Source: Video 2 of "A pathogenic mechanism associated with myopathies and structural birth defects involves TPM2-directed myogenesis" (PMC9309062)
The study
The authors express wild-type or disease-associated variants of human Tropomyosin 2 (TPM2), an actin-binding protein, in Drosophila embryos, mouse C2C12 cells and zebrafish, and examine muscle development and function.

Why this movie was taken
It is part of the live imaging of myotube guidance, in which a growing embryonic muscle cell extends projections towards tendon cells at the segment border. Two panels show living Drosophila embryos (stage 12 at mounting): left, wild-type TPM2; right, TPM2.K49Del (a deletion of lysine 49). The transgenes are GFP-tagged and driven by slou.Gal4 in a subset of muscles, in otherwise unspecified background. Grey is GFP fluorescence. The longitudinal oblique 1 (LO1) myotube is pseudocoloured blue (left) or red (right); pseudocolours were added by the authors to follow cells and are not separate markers. Confocal, one scan every 2 min; printed clock (h:min) runs from 0:00, when GFP was first detected, to 3:18. Scale bar length is not stated for the movie (5 µm in the related figure stills).

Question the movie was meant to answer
How do the shape and leading edges of the LO1 myotube change over time in each genotype?

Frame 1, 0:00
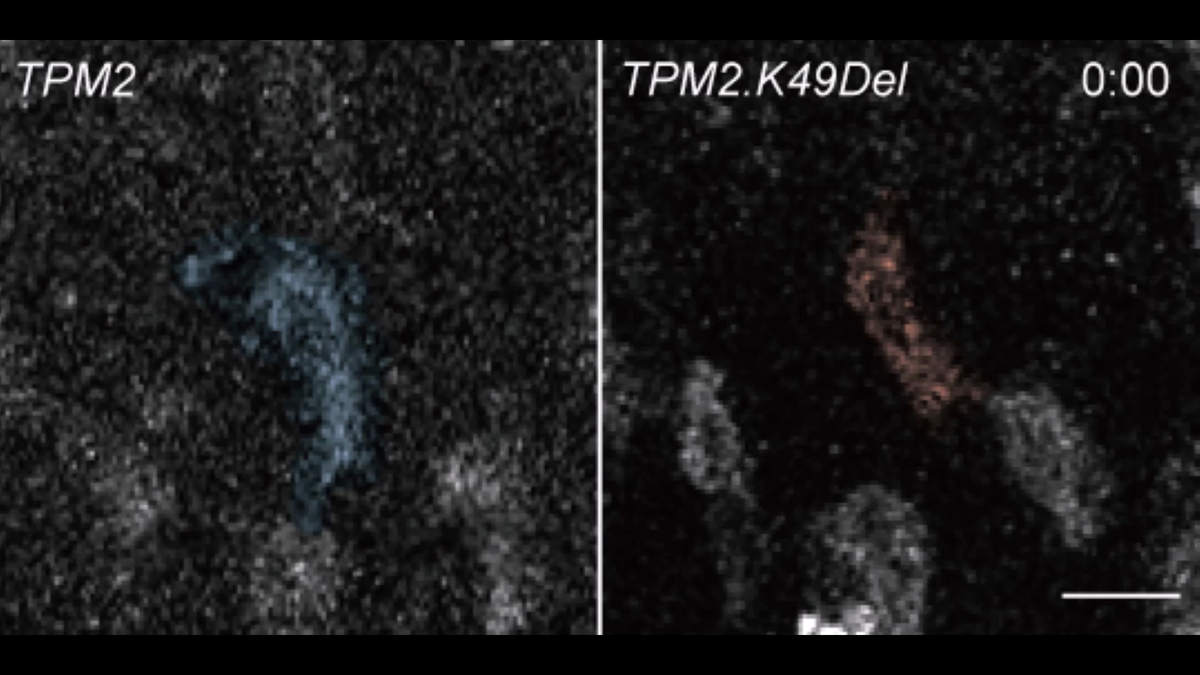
The LO1 myotubes in both embryos have just accumulated enough GFP-tagged TPM2 to be seen, and both are already elongated. An embryonic fly muscle begins as a founder cell, which sends actin-rich leading edges from its ends toward tendon cells at the segment border, where it attaches. In other recordings, the LO1 founder reaches its attachment sites before it becomes multinucleate by fusing with myoblasts [PMC11417883], so these are probably single-nucleus cells. Tropomyosin lies along actin filaments as a coiled-coil dimer, and earlier fly work links it to actin accumulation at the myotube leading edge [PMC11417883]. A variant could therefore disturb guidance before any sarcomere exists. The movie tests this by expressing wild-type TPM2 or K49Del in slou-positive muscles; the tendon cells are unlabelled, so the targets must be inferred.

The wild-type LO1 is bent, with a slender process reaching sideways from one end and a taper at the other, which suggests leading edges are already forming. The K49Del LO1 is a shorter, straighter rod with a faint extension toward a neighbouring labelled muscle cell, possibly an early projection. Other slou-driven cells are rounded or spindle-shaped. Signal is barely above background, especially in the wild type, so thin protrusions may be missed. These starting differences could reflect slight differences in stage or orientation, and one frame cannot assign them to genotype.

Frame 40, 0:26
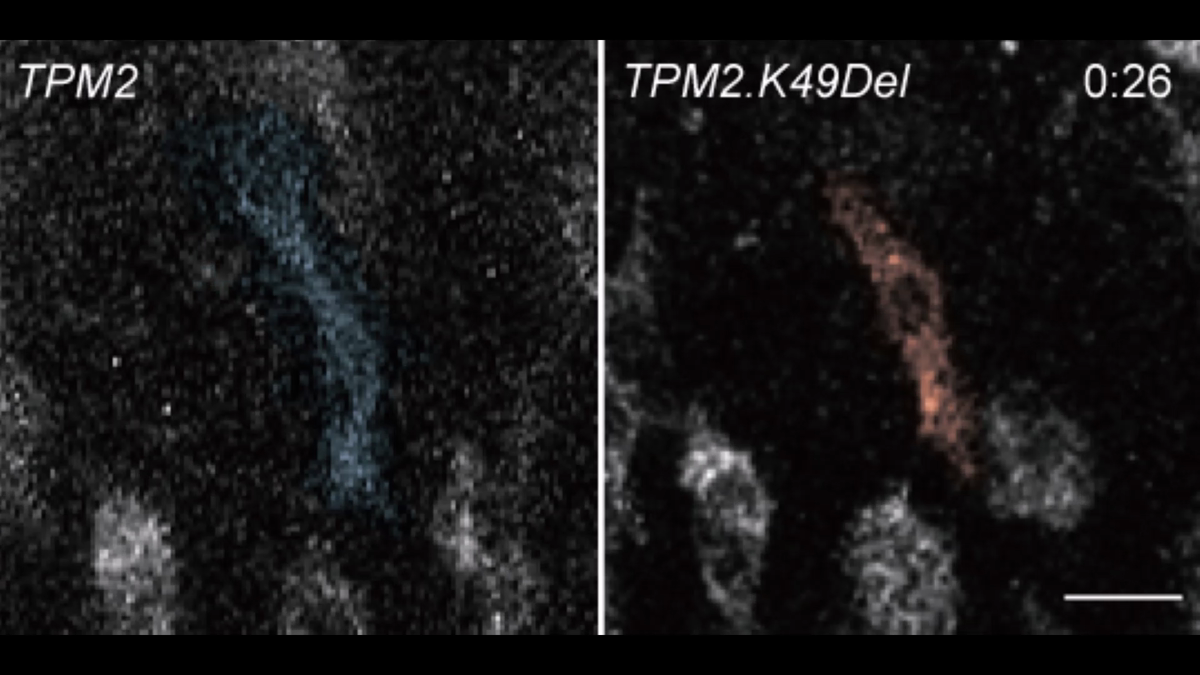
Both LO1 myotubes are elongating along one axis, so K49Del does not block early outgrowth: over 26 min each lengthens by about a third. The wild-type cell does this while reorganising one end. Its sideways process persists beside a second, more axial projection, giving a forked end from about 0:04 to 0:18. The side branch fades by 0:20, returns faintly at 0:24 and is no longer distinct at 0:26, leaving a straighter cell with a broad end. A faint GFP-poor centre in that end from about 0:22 suggests that it holds the nucleus as well as the leading edge; in other recordings the LO1 nucleus follows the leading edge [PMC11417883]. This fits probing followed by stabilisation of one direction, probably through local actin assembly and turnover, although a thin branch could have left the focal plane.

The K49Del myotube extends at both ends but stays narrow and tapered, without a comparable fork or broad front. Its faint side extension toward the neighbouring muscle cell appears only intermittently and is not maintained, so it was not a stable projection. A GFP-poor oval in the cell body is probably a nucleus excluding tropomyosin. The leading edges differ, but a difference in stage or viewing angle remains possible.

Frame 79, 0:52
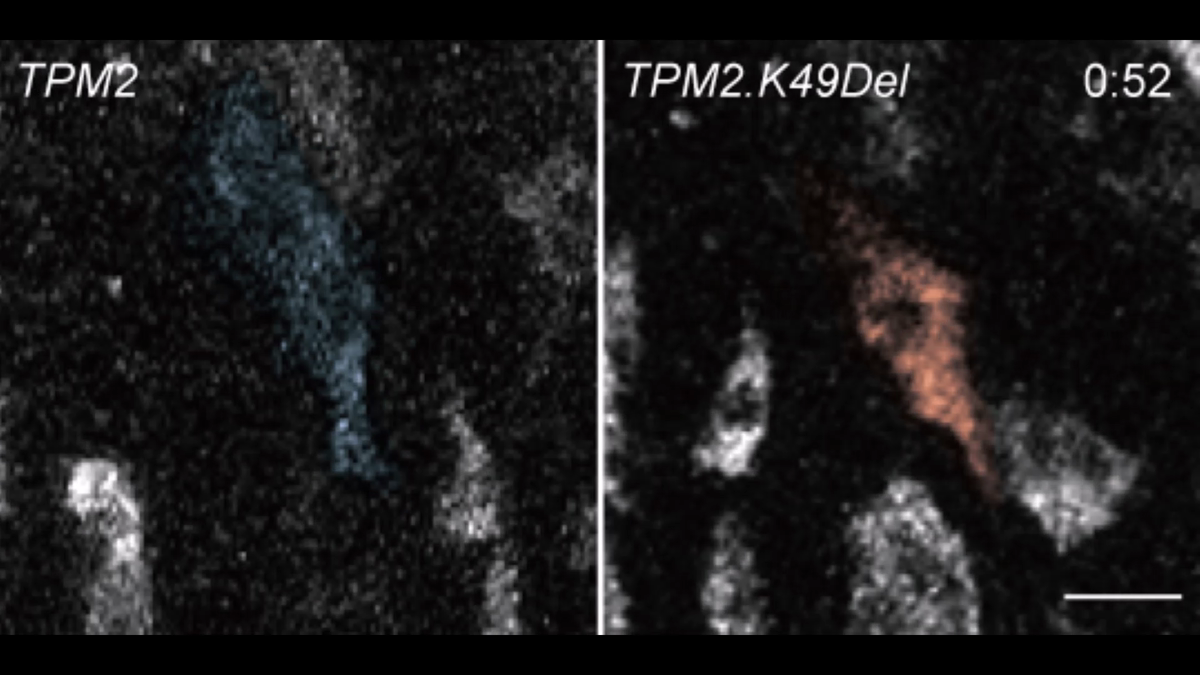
Both LO1 myotubes now gain girth, and the K49Del cell passes its peak length. Its upper process extends until about 0:36-0:40, making the cell roughly a fifth longer than at 0:26 and about as long as the wild type, so early two-ended outgrowth is intact. From about 0:42 that process dims, frays and draws back, and by 0:44-0:52 the cell is again close to its 0:26 length. Its widest part, around the persistent GFP-poor oval (probably the nucleus), broadens by more than half, mostly between 0:28 and 0:38, while the lower tip stays thin beside the neighbouring muscle cell.

The wild-type cell broadens through its upper half from about 0:34, while its end-to-end length barely changes: the upper tip advances and narrows slightly as the opposite end pulls back into a slim process. The extra girth need not mean fusion, because LO1 founders elsewhere enlarge and elongate across the segment before fusing [PMC11417883]. No fusion is visible here, and flattening or rotation could also widen the profile.

Nearby, a K49Del-expressing cell extends a process by 0:42, separates from the labelled cell beneath it and moves in that direction. K49Del therefore does not abolish protrusion or motility, although this cell's identity is unknown.

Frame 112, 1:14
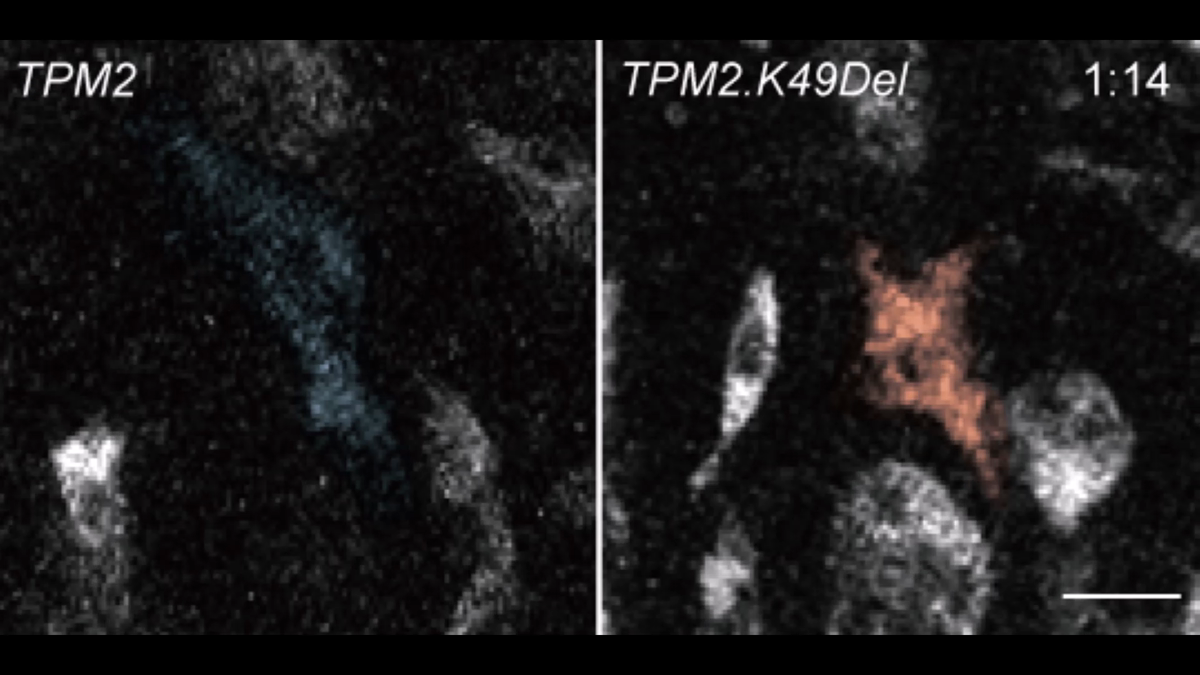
The two LO1 myotubes now diverge: the wild-type cell settles into two opposed leading edges, while the K49Del cell loses its long axis and branches. In the wild type, whose image is held unchanged from 0:54 to 0:58, the broad upper end has narrowed into a tapered process by 1:02. That tip then travels sideways, more than nearby labelled cells shift, while the lower tip moves little, leaving a more oblique spindle with a GFP-poor oval, probably the nucleus, near mid-body. This looks like steering: in other recordings the dorsal LO1 leading edge reaches a choice point and turns toward an anterior attachment site [PMC11417883], although here the tendon targets are only presumed.

The K49Del myotube withdraws its upper process by about 1:02, shortening by about a fifth while its lower tip holds position. The blunt upper end widens by 1:06 and splits into two short horns by 1:10, both still present at 1:14. K49Del may therefore impair stabilisation of one actin-based front rather than protrusion itself, though the wild type also forked early and then resolved it.

The nearby K49Del-expressing cell shortens, then extends a new process from its opposite end from 1:02 and becomes a slender spindle, so the variant does not prevent polarised elongation in every cell.

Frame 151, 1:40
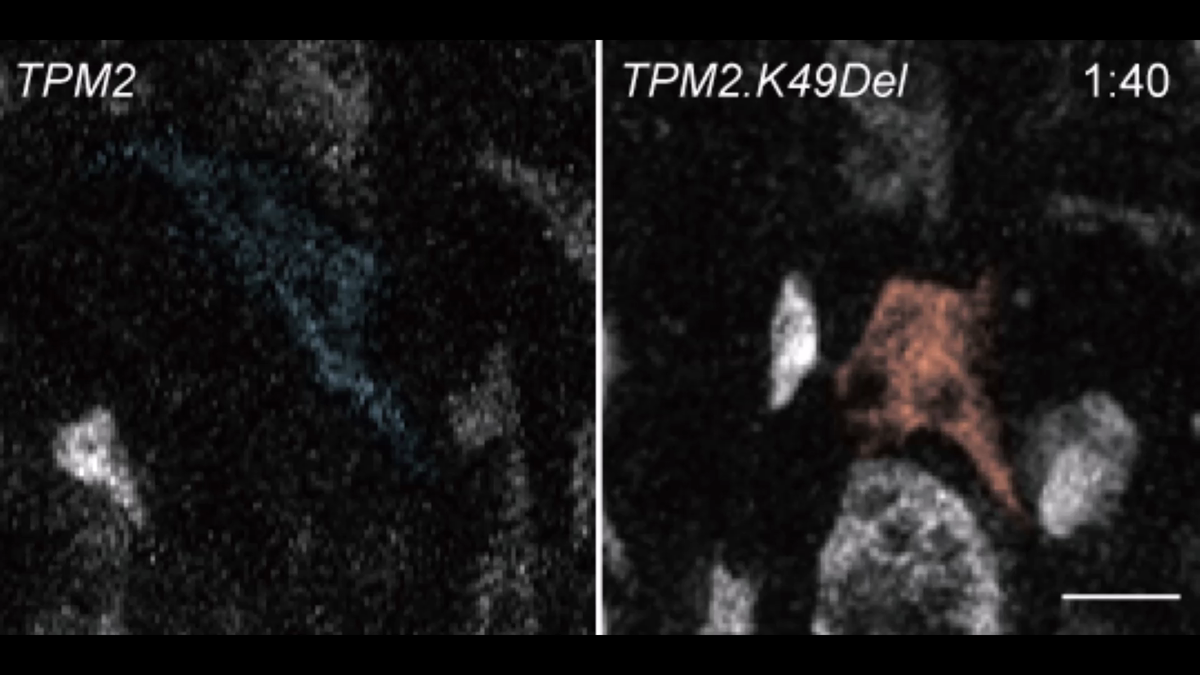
The wild-type LO1 myotube maintains its two-ended axis while the K49Del myotube spreads into a multipolar cell. The wild-type cell keeps roughly the same length: its lower half slims into a tapered process, and its upper tip turns sideways by 1:40, which may be the leading edge steering.

The K49Del cell adds a third front, a lower corner opposite its lower process, by 1:22, giving it four corners until about 1:36. One upper horn is then absorbed into a flat edge by 1:40. Its lower process meanwhile lengthens and thins, so one pole still grows; the defect looks more like failure to suppress competing fronts, probably through misregulated actin.

A second GFP-poor oval becomes enclosed beside the first by 1:36. This may be another nucleus, consistent with fusion, or a gap wrapped by the spreading cell.

The nearby K49Del-expressing cell loses its long tail, briefly extends the opposite end at 1:22, then compacts, so its earlier elongation was not stable.

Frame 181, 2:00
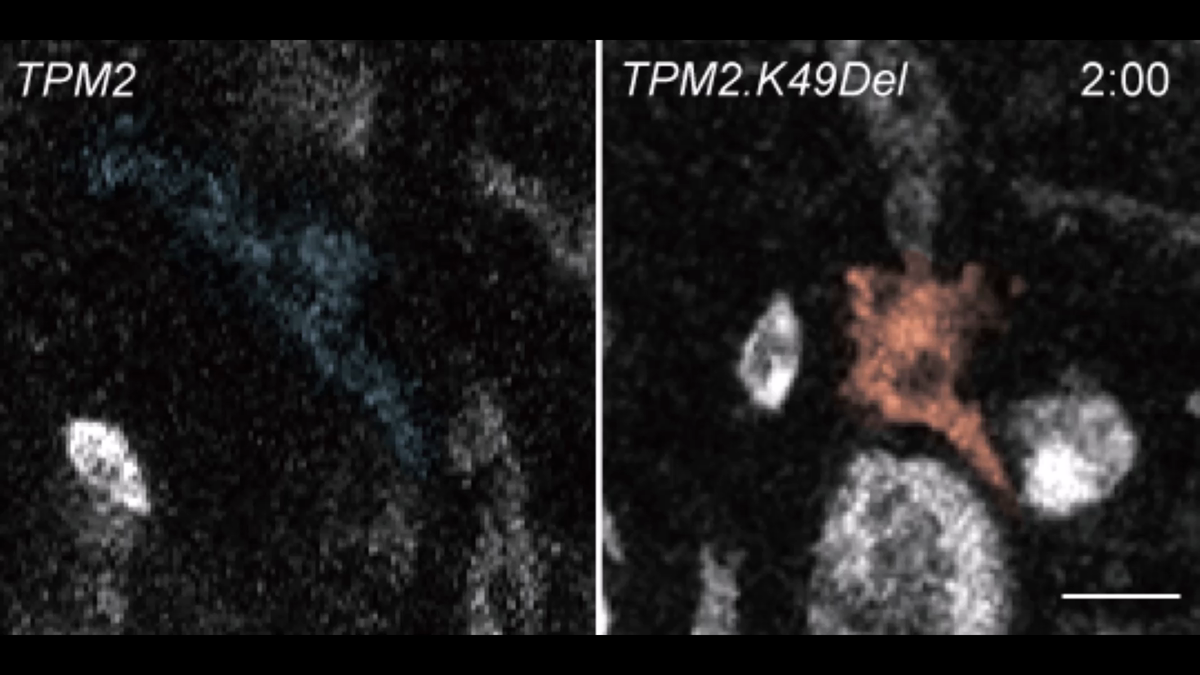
The wild-type LO1 myotube holds its two-ended axis while the K49Del myotube keeps reshuffling its fronts. The wild-type cell barely changes length. Its upper leading edge switches between pointed and frayed shapes and is blunter by 2:00, perhaps because a front near its target is spreading. Its lower process keeps pointing the same way.

The K49Del myotube pulls in its ragged left side from about 1:50 and loses the lower corner by 2:00, so some extra fronts are removed. Its upper edge, however, carries three short projections by 2:00. The lower process thickens at its base without advancing its tip, so material is probably redistributed rather than used for outgrowth. Competing, short-lived actin fronts fit this better than a loss of protrusion.

The second GFP-poor oval opens to the outside and then disappears, so it was more likely a gap than a nucleus; the first persists.

The neighbouring K49Del cell approaches LO1 around 1:50, trails a thin tail, then moves away as a compact spindle; no fusion is seen.

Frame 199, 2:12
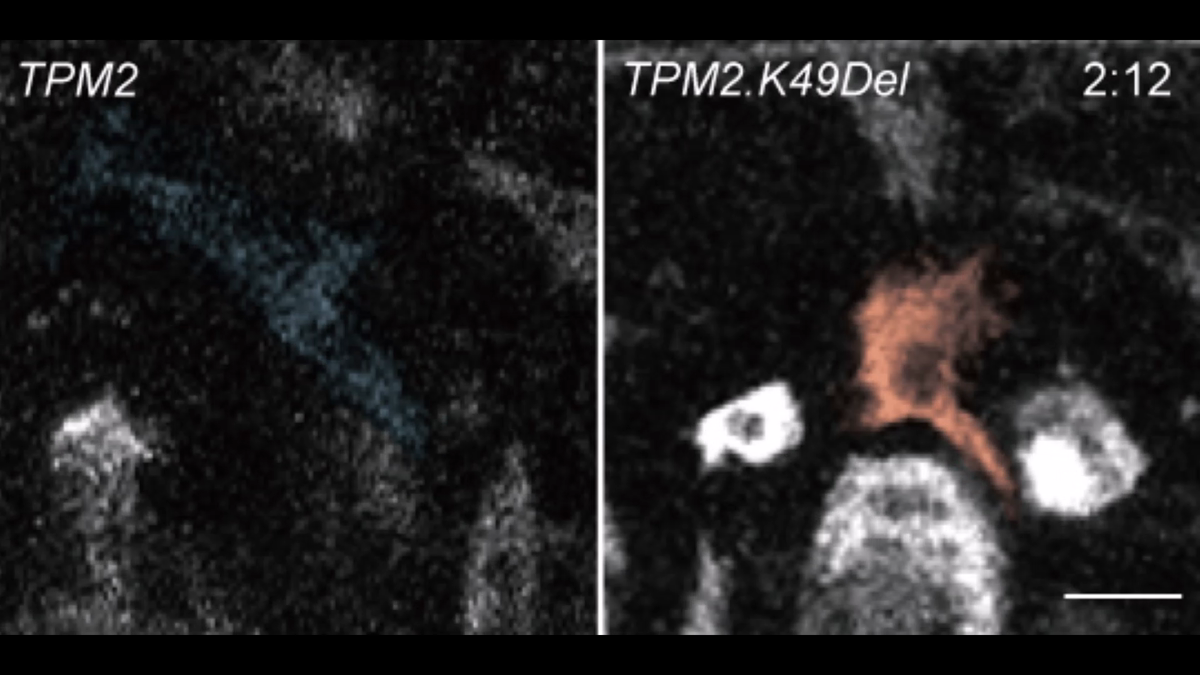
The K49Del LO1 myotube keeps replacing one front with another, while the wild-type cell retains its long axis but now branches modestly. In K49Del, the upper-left corner rounds off from about 2:06, leaving mainly an upper-right horn. Meanwhile a thin spike emerges from the lower corner lost earlier, is clearest at 2:08, and becomes a short pointed foot by 2:12. The lower process holds its length, so protrusive activity, probably actin-driven, is shifting between sites without net elongation. The GFP-poor oval persists, as expected for a nucleus.

The wild-type upper end splays into short, faint branches by 2:12, and its mid-body bulge sharpens into a side projection from 2:10. Side fronts are therefore not unique to K49Del; the difference is that the wild type keeps its main axis. The splayed end could be exploring near a tendon target, but dim signal leaves this uncertain.

The neighbouring K49Del cell extends a thin process away from LO1 by 2:04, which thickens by 2:08 as the cell shifts that way.

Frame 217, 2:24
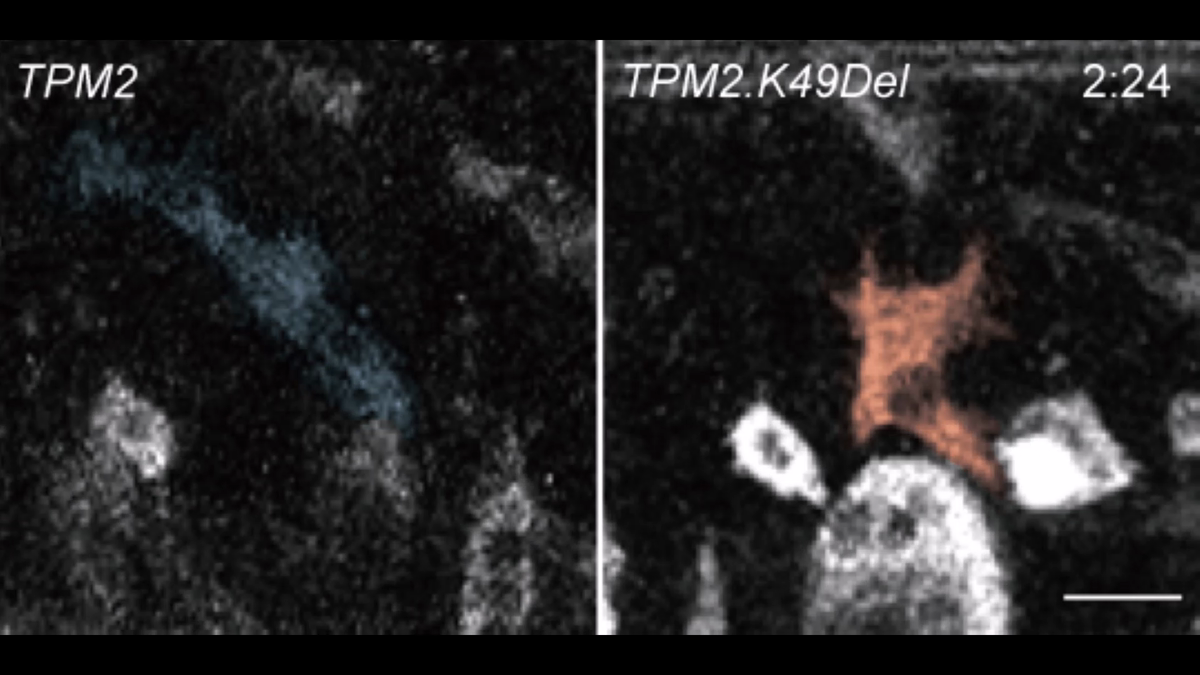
The wild-type LO1 myotube resolves its extra fronts while the K49Del myotube rebuilds them. In the wild type, the mid-body projection is largely absorbed between 2:16 and 2:24 and the splayed upper end gathers into one blunt front, leaving a straighter two-ended cell of similar length. Its branches were therefore transient.

In K49Del, the upper-left horn lost earlier regrows from about 2:16 and sharpens by 2:24 opposite the persistent upper-right horn. With the lower foot and lower process, this restores four corners. Fine side filaments appear around 2:20, while the lower process thickens at its base and its tip draws back slightly. Recurrent fronts with no net elongation again suggest poor selection among actin-based protrusions, probably a tropomyosin effect.

The nearby K49Del-expressing cell reverses polarity, extending a thin process from 2:18 that reaches the large labelled cell by about 2:22, with its body following. Contact could precede fusion, but none is visible. Several GFP-poor ovals in the large cell suggest it is multinucleate.

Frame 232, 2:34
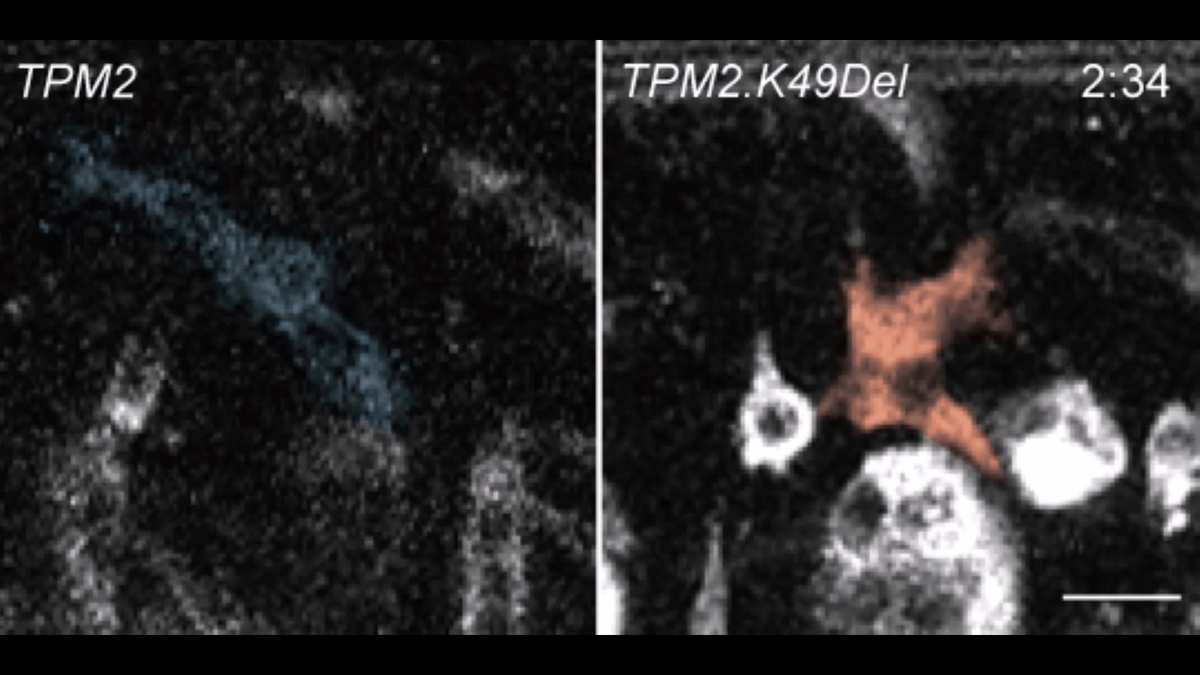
The K49Del LO1 myotube is still redirecting its fronts rather than lengthening, while the wild-type cell holds its two-ended axis. In K49Del, the downward foot rounds off by 2:28. The same corner then puts out small spikes at 2:30 and becomes a sideways point reaching toward the nearby labelled cell by 2:34. The upper-left horn, thin and ragged until 2:30, thickens into a broad, shorter corner, while the upper-right horn and lower process roughly hold their reach. Local actin assembly and retraction probably continue, without one axis winning. The GFP-poor oval persists, as expected for a nucleus.

The wild-type LO1 keeps its length. Its mid-body bulge persists and its lower half broadens by 2:34, so it is stable in direction but not in outline.

The nearby K49Del-expressing cell withdraws from the large labelled cell after 2:26, extends a process the opposite way and rounds up. Their contact was therefore transient and did not lead to fusion.

